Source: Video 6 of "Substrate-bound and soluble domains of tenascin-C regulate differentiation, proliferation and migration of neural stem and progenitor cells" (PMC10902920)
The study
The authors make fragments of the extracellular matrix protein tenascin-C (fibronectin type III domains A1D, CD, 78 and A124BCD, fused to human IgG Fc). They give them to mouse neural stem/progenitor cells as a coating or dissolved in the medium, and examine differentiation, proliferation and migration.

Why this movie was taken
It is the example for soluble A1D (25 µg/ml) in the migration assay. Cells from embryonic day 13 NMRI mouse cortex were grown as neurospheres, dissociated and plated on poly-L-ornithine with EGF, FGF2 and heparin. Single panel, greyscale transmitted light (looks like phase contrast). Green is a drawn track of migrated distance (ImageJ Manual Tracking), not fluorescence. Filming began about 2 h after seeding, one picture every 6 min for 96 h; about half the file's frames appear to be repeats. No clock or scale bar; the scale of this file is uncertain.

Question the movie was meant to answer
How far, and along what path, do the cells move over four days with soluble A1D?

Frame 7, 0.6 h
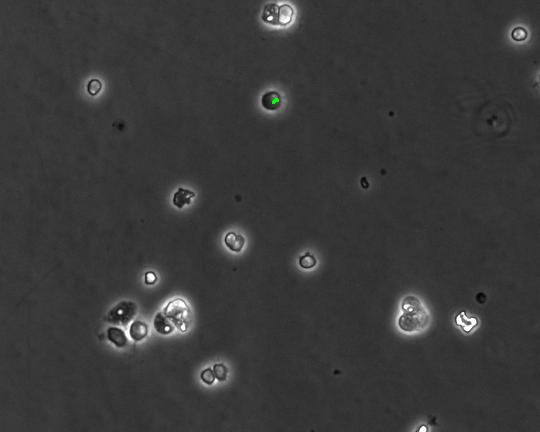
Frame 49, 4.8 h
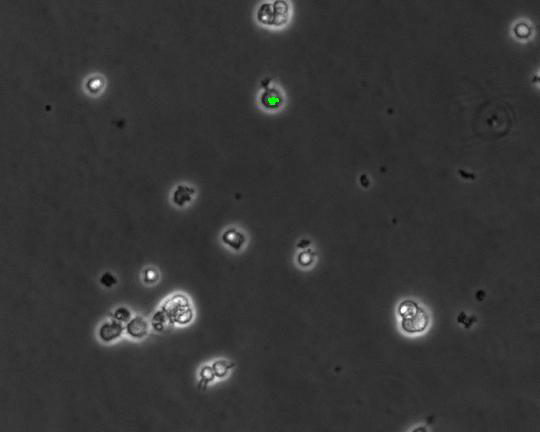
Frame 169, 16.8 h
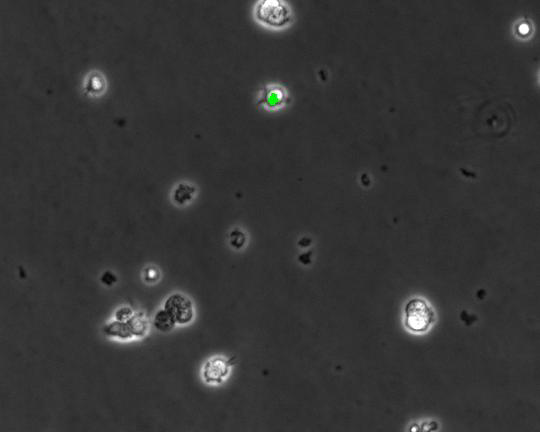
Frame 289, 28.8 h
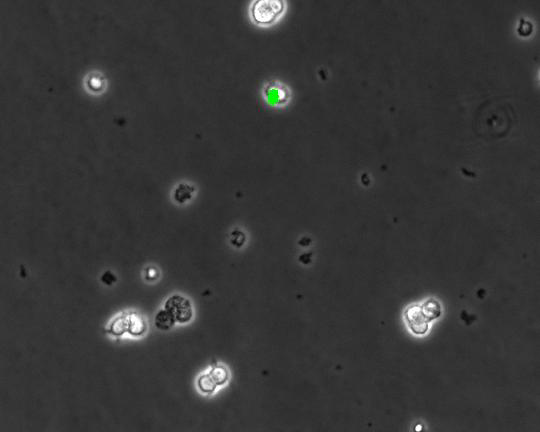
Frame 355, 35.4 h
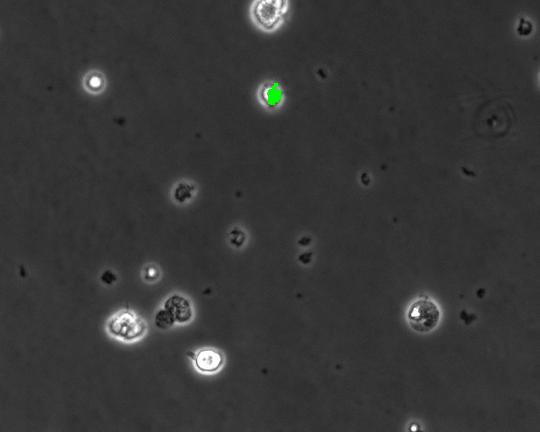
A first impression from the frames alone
The daughters enlarge greatly over about 55 h with no confirmed second division. Seen: at 0.6 h the touching daughters are small. By 46-55.6 h each lobe looks at least as wide as the mother was at 0.0 h. By eye on the close-ups, the spacing between lobe centres is about one and a half times larger (rough contact-sheet estimate). Only two lobes are resolved. The notes follow their movements but not their growth. Known: a cycling daughter normally grows to about its mother's size and then divides. Inference: cell growth may have become uncoupled from division (arrest, failed cytokinesis or polyploidy). Alternatives are osmotic swelling, rounding up from a flatter shape, or extra cells hidden in a stack. If real, EGF/FGF2 supports growth here while division stalls, perhaps because grip is weak or because of A1D.

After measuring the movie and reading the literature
Two sister cells outgrow their mother, no division seen
In one sister pair, two touching neural progenitor cells widened over about 55 hours until each looked larger than their mother had been, with no visible second division before they left the view; why this happened is untested.

Limits first. This is one sister pair. The movie holds no nuclear, DNA or dry-mass signal, so cause and mechanism are untested. My focus control on non-growing objects failed and settles nothing.

What is seen: one round cell below the left cluster divides within the first half hour. Its two daughters stay in contact and are followed until they vanish between frames 557 and 559. The mother's outline radius is about 8.2-8.6 pixels. Each daughter starts near 6.4, measures 7.1 at 16-21 h, 8.9 by about 40 h and 10.3 at 52-56 h. If they are spheres, each ends at about 1.7-1.95 mother volumes. Spacing of their centres rises 1.8-fold, partly because contact loosens. The first reader's observation therefore holds for both sisters of this pair. Fits between 22 and 39 h show no gain but come from tilted or stacked views; clear side views at 289 and 385 lie on the rising trend. A hidden division there is unlikely, since later side views show two smooth lobes, but is not excluded.

Rounding up does not explain growth between two already round stages. Focus could add some error but would hardly move the centres apart. Slow swelling with water remains open.

The other movies give a mixed answer. A coated-control pair in Video 5, with no A1D, also stays two cells until one dies near 35 h. Its radius, however, stays at 6.8-6.9 pixels through 24 h and could not be measured later. So missing a second division repeats without A1D, whereas the size gain does not yet repeat. The largest accepted single-cell fits were 8.4 in PBS and 9.4 in soluble CD, which makes the final lobes somewhat oversized at roughly 11.6 micrometres, but not giant.

The paper's counts make the lack of division ordinary: 0.57 divisions per cell over four days in soluble A1D and 0.40 in coated control, with A1D not marked as different. Figure 11 shows this pair without comment; I found no size data in what I read.

Growth continuing during a cycle block is established: arrested fibroblasts enlarge seven- to eightfold with little extra DNA, so polyploidy is not needed here. In related spinal cord cultures, most siblings of dividing clones divide within hours of each other, so paired behaviour is not surprising either.

Verdict: a real, single case of a known kind. Testing it needs many pairs with a DNA or cycle reporter and dry-mass imaging in A1D, Fc-only and PBS.

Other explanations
1. Water uptake or pre-death swelling (about 15%). For: phase contrast cannot separate water from mass; a neighbouring cluster swells and loses contrast at death. Against: gradual change, bright lobes, continuing shape changes.
2. Hidden division, more than two cells (about 10%). For: tilted or stacked views dominate frames 217-390. Against: clear side views at 237, 289, 391, 461, 525 show two lobes.
3. Focus or halo artefact as main cause (about 7%). For: the pair lifts, brightens, the halo widens, and my fixed-object control failed. Against: sharp ring, and centre spacing also rises 1.8-fold.
4. Rounding up from flat as main cause (about 3%). For: daughters are flat and dark at first. Against: rounding shrinks an outline; growth continues between two round stages, 8.93 to 10.26 px.
5. A1D-specific block (about 5%). For: the PBS movie forms large spheres; the only pair with measured gain is in A1D, and the measurable part of the control pair stays flat; soluble A1D division mean is 80% of control. Against: that difference is not marked significant (Figure 9G); a control pair also fails to redivide; by 24 h the A1D pair itself had gained little.

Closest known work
PMC6386581 (opened at passages): cell growth and division only loosely entrained; human fibroblasts arrested with Palbociclib or Doxorubicin enlarge 7-8-fold with little DNA increase. Same: growth without division. Differs: imposed arrest, fibroblasts and yeast, measured volume and DNA.
PMC6078350 (opened at passages): mouse spinal cord progenitors tracked for 96 h; most siblings divided within a few hours of each other, up to six generations in a minority; tenascin-C knockout alters cycle length. Same: cell type and sibling tracking. Differs: knockout, dividing clones selected; no size tracking in passages read.
PMC10902920 (source, opened): same movie, counts divisions.
PMC10659931 and PMC9013340: search openings only, not opened.
Left as new: only one pair's outline growth in this culture.

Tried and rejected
Early circle fits drifted to background or locked onto interior texture; a check gave a flat curve, shown wrong by overlays, then replaced. Frames 216-390 set aside as stacked, although their medians show no gain. Ellipse and radial-outline fits to the Video 5 survivor and Video 1 failed on saturated halos (survivor values 5-8 px are visibly incomplete outlines). Fixed-object focus control failed. Single-cell sizes from the main movie were contaminated by clusters and the green track, and Video 5's by multicell clusters.

